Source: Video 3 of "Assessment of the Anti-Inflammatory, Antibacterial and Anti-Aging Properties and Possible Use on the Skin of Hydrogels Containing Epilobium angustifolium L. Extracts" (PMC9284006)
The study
The authors make hydrogels containing dry extracts of the plant Epilobium angustifolium, prepared with 70% ethanol, 70% isopropanol or water, and test their biological activity, including in a scratch assay on cultured primary human dermal fibroblasts.

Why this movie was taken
It is one of four scratch-assay movies (untreated control and three hydrogels). By its number it should be the ethanol-extract hydrogel (HEa-EtOH, 0.2%, i.e. 100 µg/ml extract), but nothing in the frames names the treatment and the text numbers the movies differently, so this is not certain. Fibroblasts were grown for about 48 h, scratched with a 200 µl pipette tip, washed twice and treated. Single panel, greyscale microscopy, no fluorescent marker described. The printed clock runs from 17:16:42 to 05:16:40 the next day, about 12 h; the methods state one image every 30 min. Scale bar 500 µm.

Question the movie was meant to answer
How do the fibroblasts and the scratched area behave over 12 h in this condition?

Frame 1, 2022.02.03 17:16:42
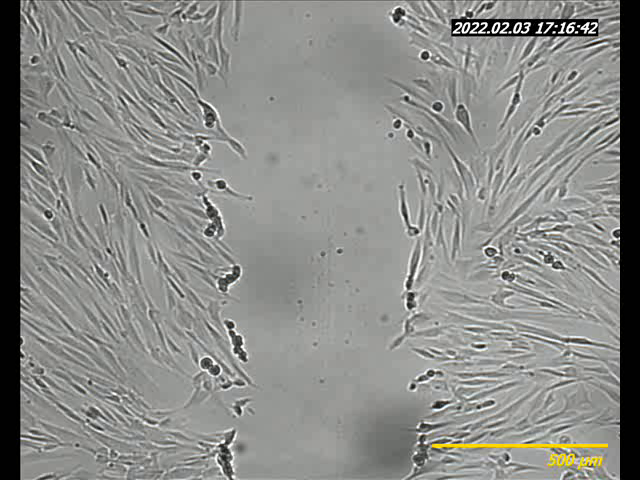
Dermal fibroblasts are the migratory, matrix-building cells of the skin, and this sheet has just lost a strip of its neighbours to a pipette tip. At confluence, crowding packs these spindle cells side by side into aligned streams and contact inhibits their movement. A scratch removes that restraint on one side. In fibroblasts generally, edge cells then polarise through Rac- and Cdc42-driven actin protrusion, grip the substrate through integrin adhesions and pull their rears forward by myosin contraction, moving as loosely linked individuals rather than as a tight epithelial sheet. The assay asks how well they do this under the treatment, probably the ethanol-extract hydrogel. Over 12 h, closure should mainly reflect migration, though division may contribute.

At the start, the gap is roughly 450–550 µm wide and empty of spread cells, holding only small particles. Behind both margins the fibroblasts remain elongated and well attached, in streams that meet the wound at different angles. The margins themselves carry compact, rounded clumps, probably cells torn or rolled up by the tip; whether they are dead or can respread is unclear. A few edge cells already have slender processes reaching into the gap, but one frame cannot distinguish new protrusions from stretched remnants, so migration is not yet established.

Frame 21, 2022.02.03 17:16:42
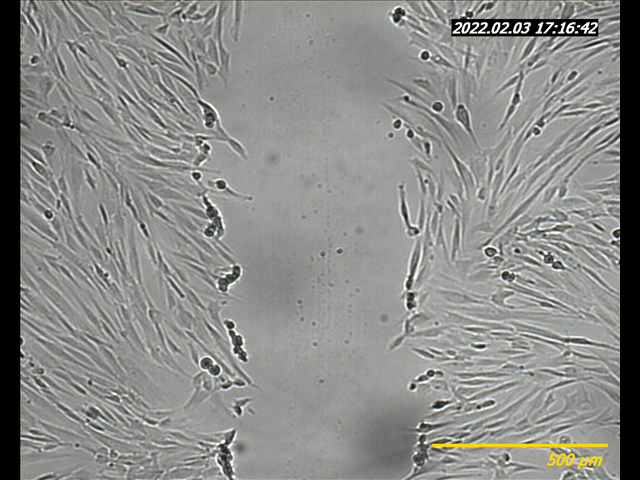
The fibroblasts have not had time to respond: the clock still reads 17:16:42, and every edge cell, process and rounded clump keeps its place and shape, so this is the same moment held on screen. The stillness therefore says nothing about a migration lag, arrest or an effect of the treatment, and the slender processes at the margins remain unexplained.

This state does serve as the baseline for what each edge cell must do next. Along the lower part of the right margin, many fibroblasts already lie with their long axis pointing into the gap, whereas some just above lie nearly parallel to the cut, and much of the left sheet meets it obliquely. Cells already aligned toward the space could probably advance by extending one existing end, while those parallel to it would first have to turn or form a new front, so entry may be uneven along the wound.

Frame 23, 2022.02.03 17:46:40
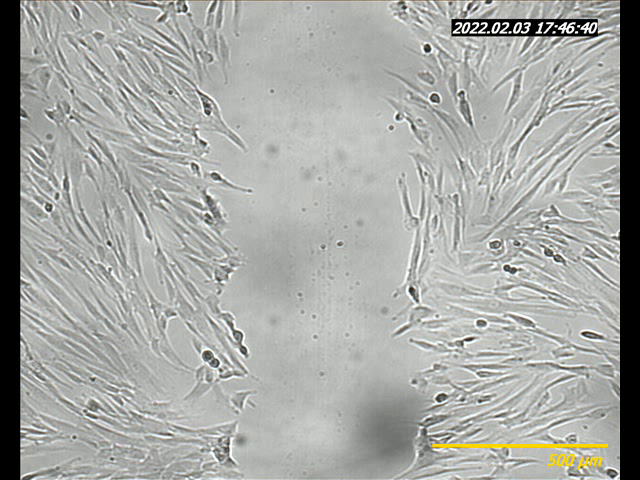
The wound edge is recovering before it advances. Within 30 min several of the rounded clumps have begun to flatten: one midway along the left margin is now a jagged, spread cell with short points toward the gap, and near the bottom of both margins the lumps are opening into broad, roughly triangular cells. This settles part of the earlier doubt, since at least some of these cells are alive and reattaching, probably by forming new integrin adhesions and pushing out actin-rich lamellae. Others are slower: the long beaded clump low on the left edge and the dark body at the foot of the right-margin cells remain compact. Some debris may also have detached.

The gap is not measurably narrower. The slender processes on the upper left margin keep essentially the same reach once a shift of the whole field of about 20 µm along the wound is allowed for, so they act more like pre-existing extensions than fast-advancing fronts. Deeper in the sheet, several rounded cells stay round, including a pair near the left margin, so recovery is not uniform. One cell behind the right margin now appears round; it may be entering mitosis or detaching.

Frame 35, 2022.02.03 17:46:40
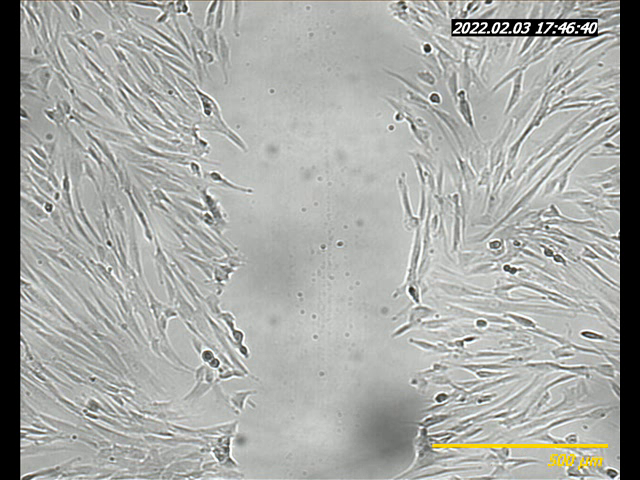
The fibroblasts did nothing new here: the clock still reads 17:46:40, and every edge cell, process and rounded cell is unchanged, so this is the same 30 min time point held on screen. The stillness says nothing about migration speed, nor about the fate of the round cell behind the right margin.

The held view does show how unevenly the edge has recovered. Near the middle of the left margin, some cells have ragged, pointed borders but still carry dark, compact bodies, so they are probably only partly respread. The slender cell above them has a small compact body and one thin process ending in a small knob, with no broad lamella. In fibroblasts generally, a broad, flat front marks active Rac-driven advance, whereas a thin process can equally be a retraction fibre or a stretched remnant. Whether that tip widens or withdraws at the next time point should help separate these.

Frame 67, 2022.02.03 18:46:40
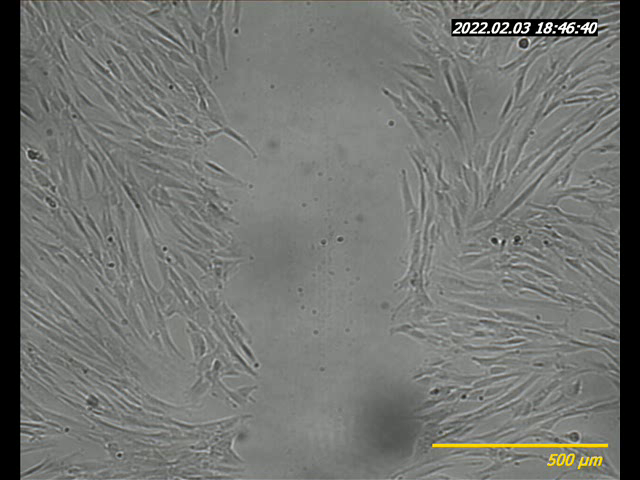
The fibroblasts are finishing their recovery and the first edge cells are starting to move out. Most compact clumps on both margins have now flattened. The dark body low on the left edge has drawn out into a spindle pointing into the gap, probably as new adhesions let actin-driven spreading overcome the tension that kept it round. The image is dimmer now, but these cells changed outline, so this is more than lost contrast.

Several tips on the left reach roughly 25–40 µm farther, while the right margin barely moves, so the gap is only slightly narrower. This fits individual protrusion, not advance of the whole sheet. The slender cell with the knobbed process has flattened its body without withdrawing or widening its tip, so it is probably a recovering cell rather than a dead remnant.

The round cell behind the right margin had already drawn out into a tapering spindle by 18:16 and now lies flat in its stream. It was therefore alive and attached, but no clear daughters appeared, so mitosis is unproven. In the far left sheet, a spindle rounded up in place by 18:16 and is still compact, which fits entry into mitosis. A round body new in the upper right could be dividing or drifting.

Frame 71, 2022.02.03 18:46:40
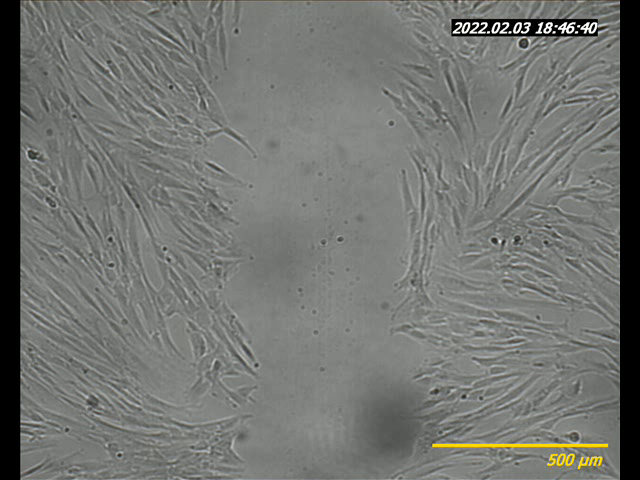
The fibroblasts did not change: the clock still reads 18:46:40, and the tips, spindles and round bodies keep their places and outlines, so this is the same 90 min time point held on screen. It says nothing about whether the left-side tips keep advancing or whether the round bodies divide.

The held view offers a possible reason for the lagging right margin. Midway along it, a bundle of long fibroblasts lies parallel to the cut, presenting flanks to the gap; only at its lower end do cells fan short processes toward the space. Many left-edge cells already point obliquely inward. In fibroblasts generally, protrusion favours the ends of the long axis, so the bundle probably must turn or form new fronts. Alignment cannot be the whole explanation, because cells lower on the right point inward yet had barely advanced either, though an out-of-focus shadow obscures part of that edge.

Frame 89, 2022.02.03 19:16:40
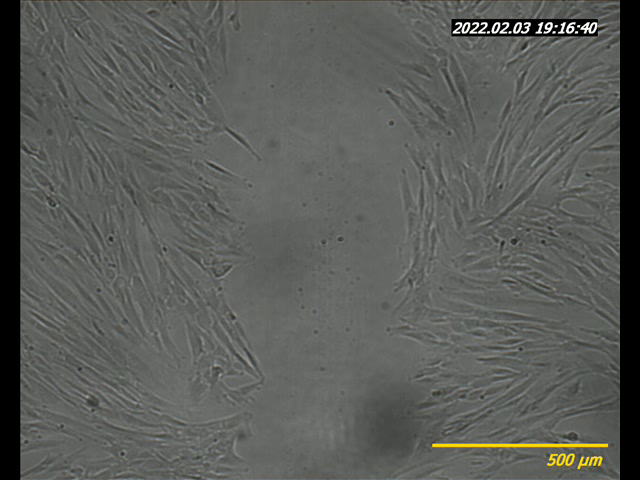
Edge fibroblasts on both sides are now extending into the gap, still as individuals. Particles in the gap hold their places, so the small advances are not field drift. The slender upper-left cell has moved its tip about 15 µm farther and now trails only a thin tail, as if its rear is being drawn in by myosin contraction. Its knobbed-process neighbour keeps nearly the same reach. The low left spindles now meet in a point roughly 20 µm deeper in the gap. In the lagging right margin, a cell just below the parallel bundle has extended by about 10 µm, while the bundle still mostly lies along the cut. This supports alignment as a partial influence.

A cell midway along the left edge has become darker and more triangular, so it may be pulling in rather than advancing.

The compact body in the far left has drawn out into slender dark cells at its own site, so it respread rather than drifted away; whether it divided first is unclear. The round body in the upper right has disappeared without a respread cell in its place, so that one may have been floating.

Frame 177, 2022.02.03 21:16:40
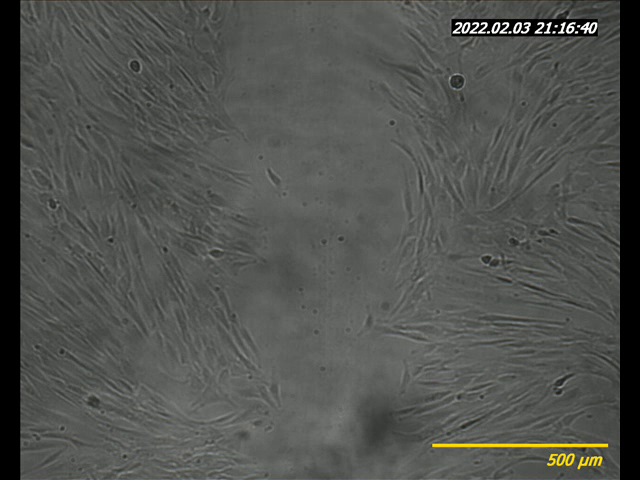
The fibroblasts have moved from reaching into the gap to migrating through it. The slender upper-left cell has let go of the sheet: its front advanced roughly 90–100 µm in 2 h, and between 20:16 and 20:46 it lost its long tail and shortened, as expected when rear adhesions release and myosin contraction pulls the body forward. Below it, a cell with a broad triangular front leads the lower left spindles about 55 µm deeper into the gap. The right margin has now joined in, with small cells emerging below the parallel bundle, which still lies along the cut.

Behind both edges, some fibroblasts are probably dividing. In the right sheet, a spindle in the upper part has become a large round cell, and close pairs of compact bodies appear, one at 20:46 and another now, the latter where a thickened spindle lay 30 min earlier. In the left sheet, a compact pair at 20:16 had flattened by 20:46, and an oval cell has now rounded at the mid-left margin. This strengthens the mitosis reading, though chromosomes are unseen and dying cells can also round. Such cells were probably already in cycle before the scratch, since quiescent fibroblasts generally need much longer than 4 h to reach mitosis.

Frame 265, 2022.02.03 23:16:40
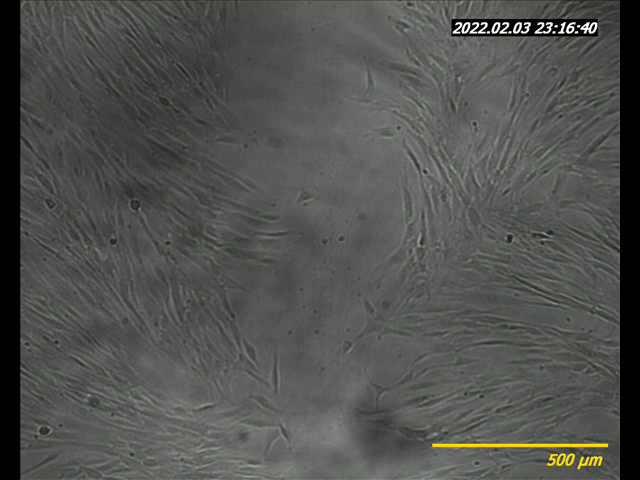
Six hours in, fibroblasts from both sides are migrating into the gap, still mostly singly. The detached upper-left cell moved about 100 µm in 2 h against fixed particles, changing from spindle to compact to triangular, probably as it rebuilt its front and released its rear. Tips on the mid-left edge advanced roughly 30–110 µm. On the right, individuals now leave the upper margin too, and lower cells reach forward while trailing long processes. The parallel bundle still barely advances, and a lower-left spindle has turned along the gap, so direction is not fixed.

Mitosis is now well supported on both sides. The oval cell at the mid-left margin became two bodies in line by 21:46 and merged into its stream by 22:16. The large round cell in the upper right became a three-lobed cluster by 21:46, then elongating bodies at 22:16 that flattened into the sheet. The compact pair farther down also respread. Nearby dark bodies stay compact, so those are more likely dying cells or debris. Division is adding some cells, even at the edge, but the visible advance is mainly migration.

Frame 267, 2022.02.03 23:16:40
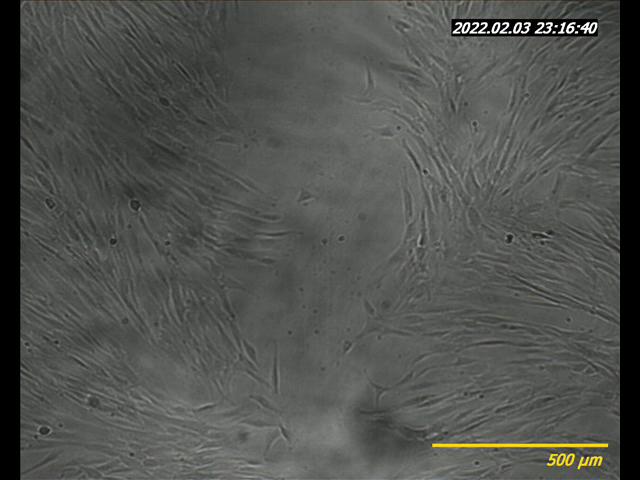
The fibroblasts did not change: the clock still reads 23:16:40, and every edge cell, lone migrant and compact body keeps its place and outline, so this is the same 6 h time point held on screen. It says nothing about a pause in migration.

The held view gives a midpoint measure. Leading cells now face each other across roughly 300–330 µm in the upper wound, 240–280 µm in the middle and 190–250 µm lower down, compared with 450–550 µm at the start. Tip distance overstates closure, because the leaders are separated by bare substrate.

Behind the right margin, streams running along the cut meet streams pointing into the gap, and the stalled bundle sits on the wound side of that junction. In confluent fibroblasts generally, neighbours tend to hold one another in a shared alignment, so those bundled cells are probably restrained by their flanking neighbours as well as by their own orientation. The still view cannot test this.

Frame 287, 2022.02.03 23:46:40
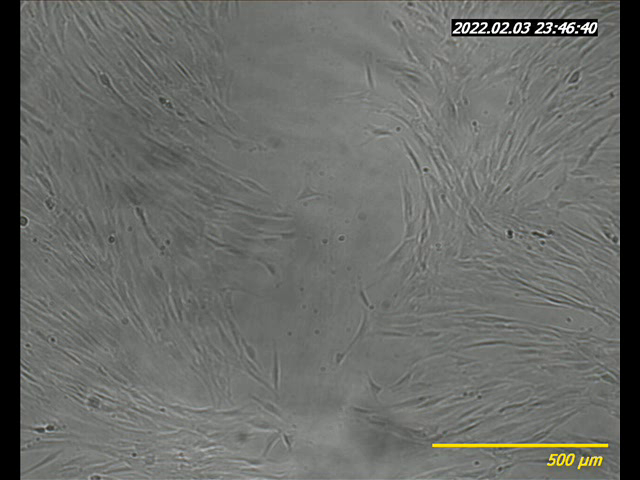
Division in the sheet is the clearest event of this half hour, well behind the edge as well as near it. The round cell in the lower left has become two adjoining compact bodies, and an oval cell in the upper left now shows paired bodies along its stream, both consistent with late mitosis, though chromosomes are unseen. A round cell in the mid-left sheet has drawn out into a dark spindle, so it is alive and readhering; no clear sister is visible. Two other spindles, upper left and upper right, have thickened at the middle and may be starting to round up.

At the wound, most mid-left tips advanced roughly 20–40 µm. A lower-right leader moved about 45 µm along and into the gap. The long strand behind it thickens at its middle, so it is probably a second spindle following in contact rather than only a stretched tail. Its Y-shaped neighbour has lost its long connecting process and become compact and triangular, as expected after rear detachment. The lone upper-left migrant barely moved but spread broader points, probably re-choosing a front. The parallel bundle still lags.

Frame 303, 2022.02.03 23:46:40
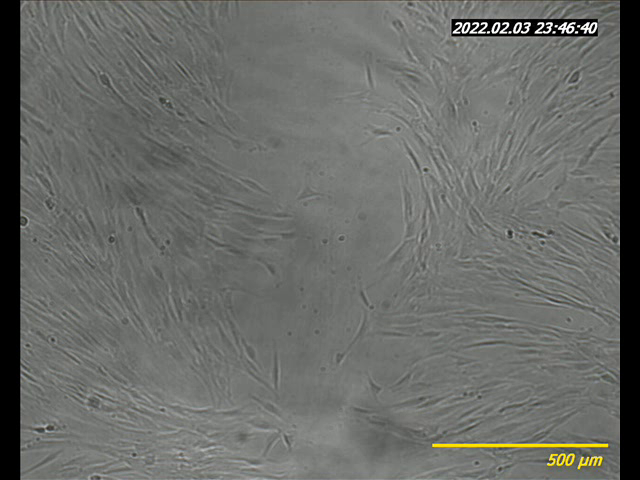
The fibroblasts did not change: the clock still reads 23:46:40, and the edge cells, the lone migrant and the probable mitotic pairs all keep their places and outlines, so this is the same 6.5 h time point held on screen. It cannot show whether the paired bodies separate, the thickened spindles round up, or the lower-right leader parts from the strand behind it.

The held view does show that the sheet behind the lower right margin is not evenly packed. Long fibroblasts there run toward the wound in streams, with smooth, lens-shaped areas between them that are either bare substrate or very thinly spread cells. Fibroblasts generally hold each other through weaker, more transient cadherin contacts than epithelial cells, so streams can part as cells move out. Stretching behind the leaders is therefore possible, but uneven seeding or growth could leave the same spaces, and one time point cannot separate them.

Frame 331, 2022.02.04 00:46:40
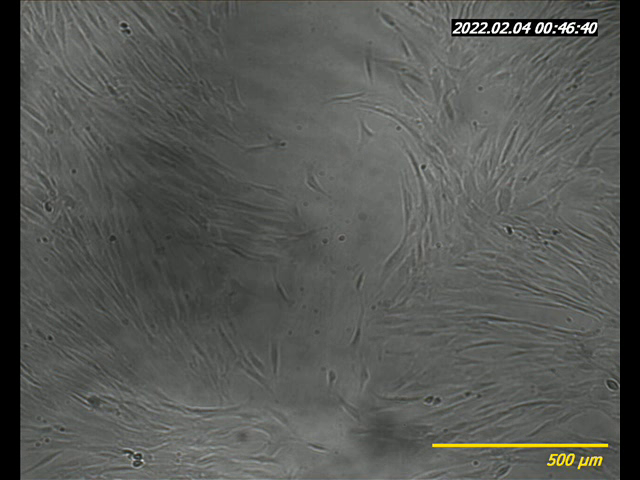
The sheet is dividing while its edge cells disperse into the gap. The thickened upper-right spindle became two compact bodies by 00:16 and had flattened by 00:46; its upper-left counterpart followed a similar course. A new round cell behind the lower right margin became an adjoining pair within 30 min. These sequences strengthen the mitosis reading, and the earlier upper-left pair has respread. Fresh compact pairs or clusters on the left remain unproven.

At the wound, a mid-left edge cell has broken away and moved about 70 µm, partly along the gap, while neighbouring tips reached up to about 80 µm farther. The lower-right leader is now compact and about 50 µm on, clearly parted from the spindle that followed it, so even this chain of two cells was loosely held. The lone upper-left migrant put out a process of about 65 µm along the gap, then narrowed and shifted about 30 µm that way, probably repolarising without neighbours to guide it. The parallel bundle still lags.

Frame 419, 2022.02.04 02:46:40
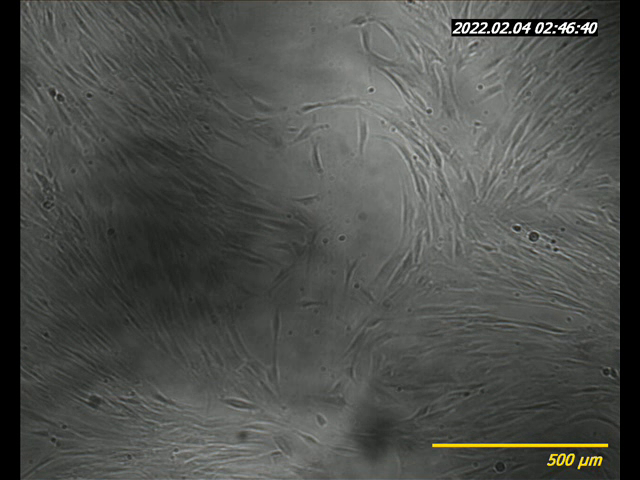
The fibroblasts have begun to bridge the wound at two levels. Near its lower end, spindles from the left and strands from the right overlapped by about 02:16 and now form a thin, nearly continuous line, though an out-of-focus shadow hides part of it. In the upper part, a right-margin leader advanced about 60–80 µm and lies in line with the upper end of the parallel bundle, within a few tens of µm of left-side cells, perhaps touching. The bundle's flank has hardly moved, so cells seem to enter along its axis, probably guided by aligned neighbours.

The lone migrant moved about 80 µm along the gap. It stretched to about 170 µm, much of it thin tail, and shortened to about 80 µm between 02:16 and 02:46, so this one cell plainly shows delayed rear release. Elsewhere, scattered individuals narrow the gap without filling it.

Division continues: behind the right margin, a cell rounded by 01:16 was two parallel bodies by 01:46 and had respread by 02:16. In the upper left, a spindle thick at its middle at 02:16 is now a compact pair. Another round cell on the right, beside persistent compact bodies, could be mitotic or dying.

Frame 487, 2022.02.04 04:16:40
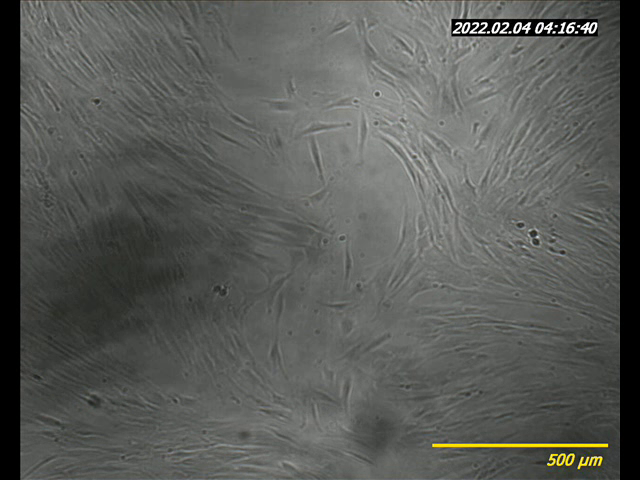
The fibroblasts are crossing and exchanging positions in the gap, not knitting it shut. The upper bridge was only transient: on reaching the left-side cells its leader shrank to a compact body at 03:16, then probably turned and moved about 70 µm along the gap by 04:16, leaving separate spindles behind. This fits contact inhibition of locomotion, in which colliding fibroblasts contract the touching edge and repolarise away (PMC4761371), though a 30 min interval leaves the cell's identity unsure. Below it, a cell has stretched across the gap to about 155 µm, while its neighbours lie along the gap. Mid-left tips gained roughly 40 µm, and a small lower cell probably moved about 70 µm rightward. The parallel bundle's flank still fronts bare substrate, so closure remains patchy.

The upper-left pair respread by 03:16. In the right sheet, a cell newly round at 03:16 was two dark bodies end to end by 03:46 and had flattened by 04:16, a clear division. Its doubtful neighbour stayed round from 02:16 to 03:46 and is now two compact bodies, so slow mitosis and death both remain possible. A cluster newly visible at the lower left edge lies where shadow hid any rounded precursor, so it is unresolved.

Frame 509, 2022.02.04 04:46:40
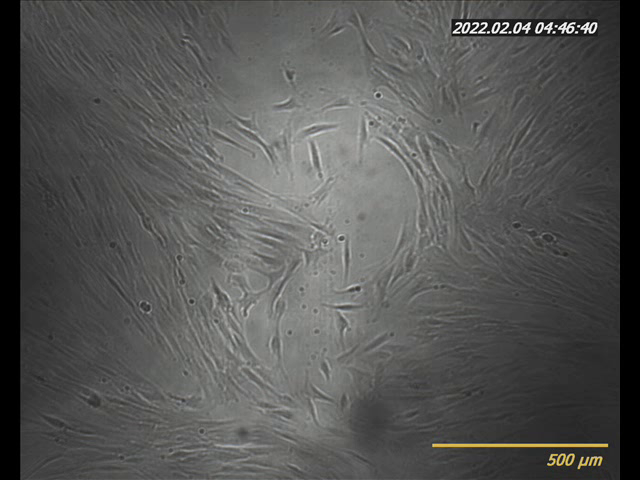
The fibroblasts are still moving singly, now contracting and re-aiming more than advancing. The cell stretched across the upper gap shortened by about 25–30 µm, losing its far tip while its opposite end held, which fits myosin contraction with release at one end only. Two migrants above it also became compact: one drew in its long process and the other shifted about 30 µm up the gap, probably repolarising. Upper-left edge cells extended downward beside them, more along the gap than across it. Lower down, a spindle with a dark body now lies where only a small round body was, and its neighbour has become triangular. The parallel bundle still fronts a smooth bare pocket.

At the lower left edge, the compact cluster has given way to two dark, pointed cells at its own place, so it probably respread there, perhaps as daughters of a division. Another compact pair now sits about 215 µm deeper in the left sheet; shadow hid that site before, so whether it arose there or drifted in is unknown. Ragged cells and open spaces near the lower left edge were shadowed too, so may not be new.

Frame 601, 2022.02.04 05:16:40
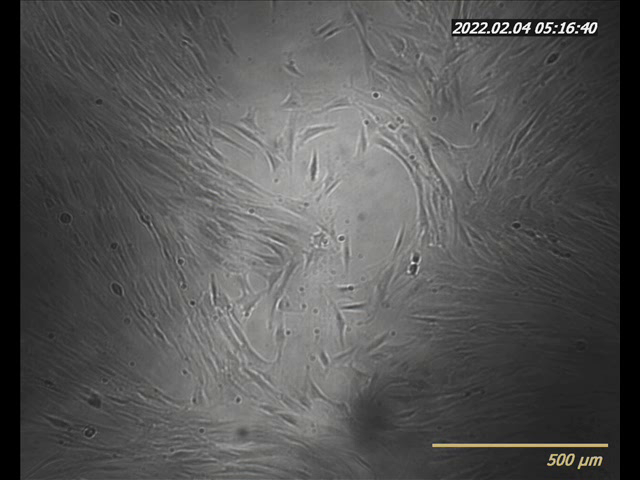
At 12 h the fibroblasts have populated the wound without closing it, and many are still contracting and re-aiming. The near-vertical upper-gap spindle shortened by about 35 µm into a dark, compact body. Lower down, a cell lying across the gap drew its left end in by about 40 µm while its right end held, as myosin contraction with one-sided adhesion release would produce. The cell just below instead stretched up along the gap. The parallel bundle still fronts a bare pocket about 200 µm wide; its outermost cell has slid toward the bundle's lower end, so the flank now lies slightly farther back.

Several round or oval cells are new in the sheet on both sides, probably some entering mitosis. The compact pair in the left sheet has gone, with elongated bodies nearby. The bright compact pair below the bundle sits where a thick, dark spindle lay 30 min earlier. Other spindles in this sheet became pairs within one interval, so late mitosis is likely, though drifting cells are not excluded.

Overall, uneven migration of single cells, with some division, partly repopulated the gap. Without the control, none of this can be credited to the extract.

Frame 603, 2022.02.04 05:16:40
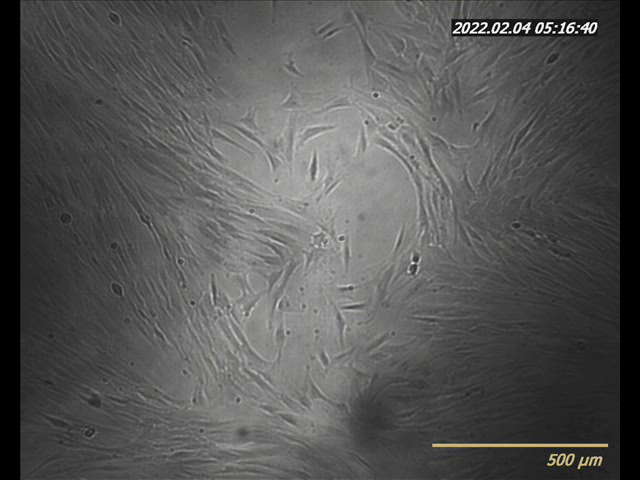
The fibroblasts did not change: the clock still reads 05:16:40, and every migrant, round cell and compact body keeps its place and outline, so this is the 12 h endpoint held on screen. It does not mean migration has stopped, and it cannot show whether the newly rounded cells divide.

The held view does qualify my summary of single-cell migration. In the mid-left wound, long fibroblasts remain packed side by side and converge into a dense tongue pointing into the gap, while the upper gap holds separate spindles and triangular cells with bare substrate between them. Repopulation therefore probably combined advance along an aligned stream with dispersal of individuals. In fibroblasts generally, crowded neighbours steer one another along a shared axis, whereas isolated cells re-aim more freely. The opposing bundle, lying along its bare pocket, fits that view, although one endpoint cannot separate the effects of alignment from those of local density.

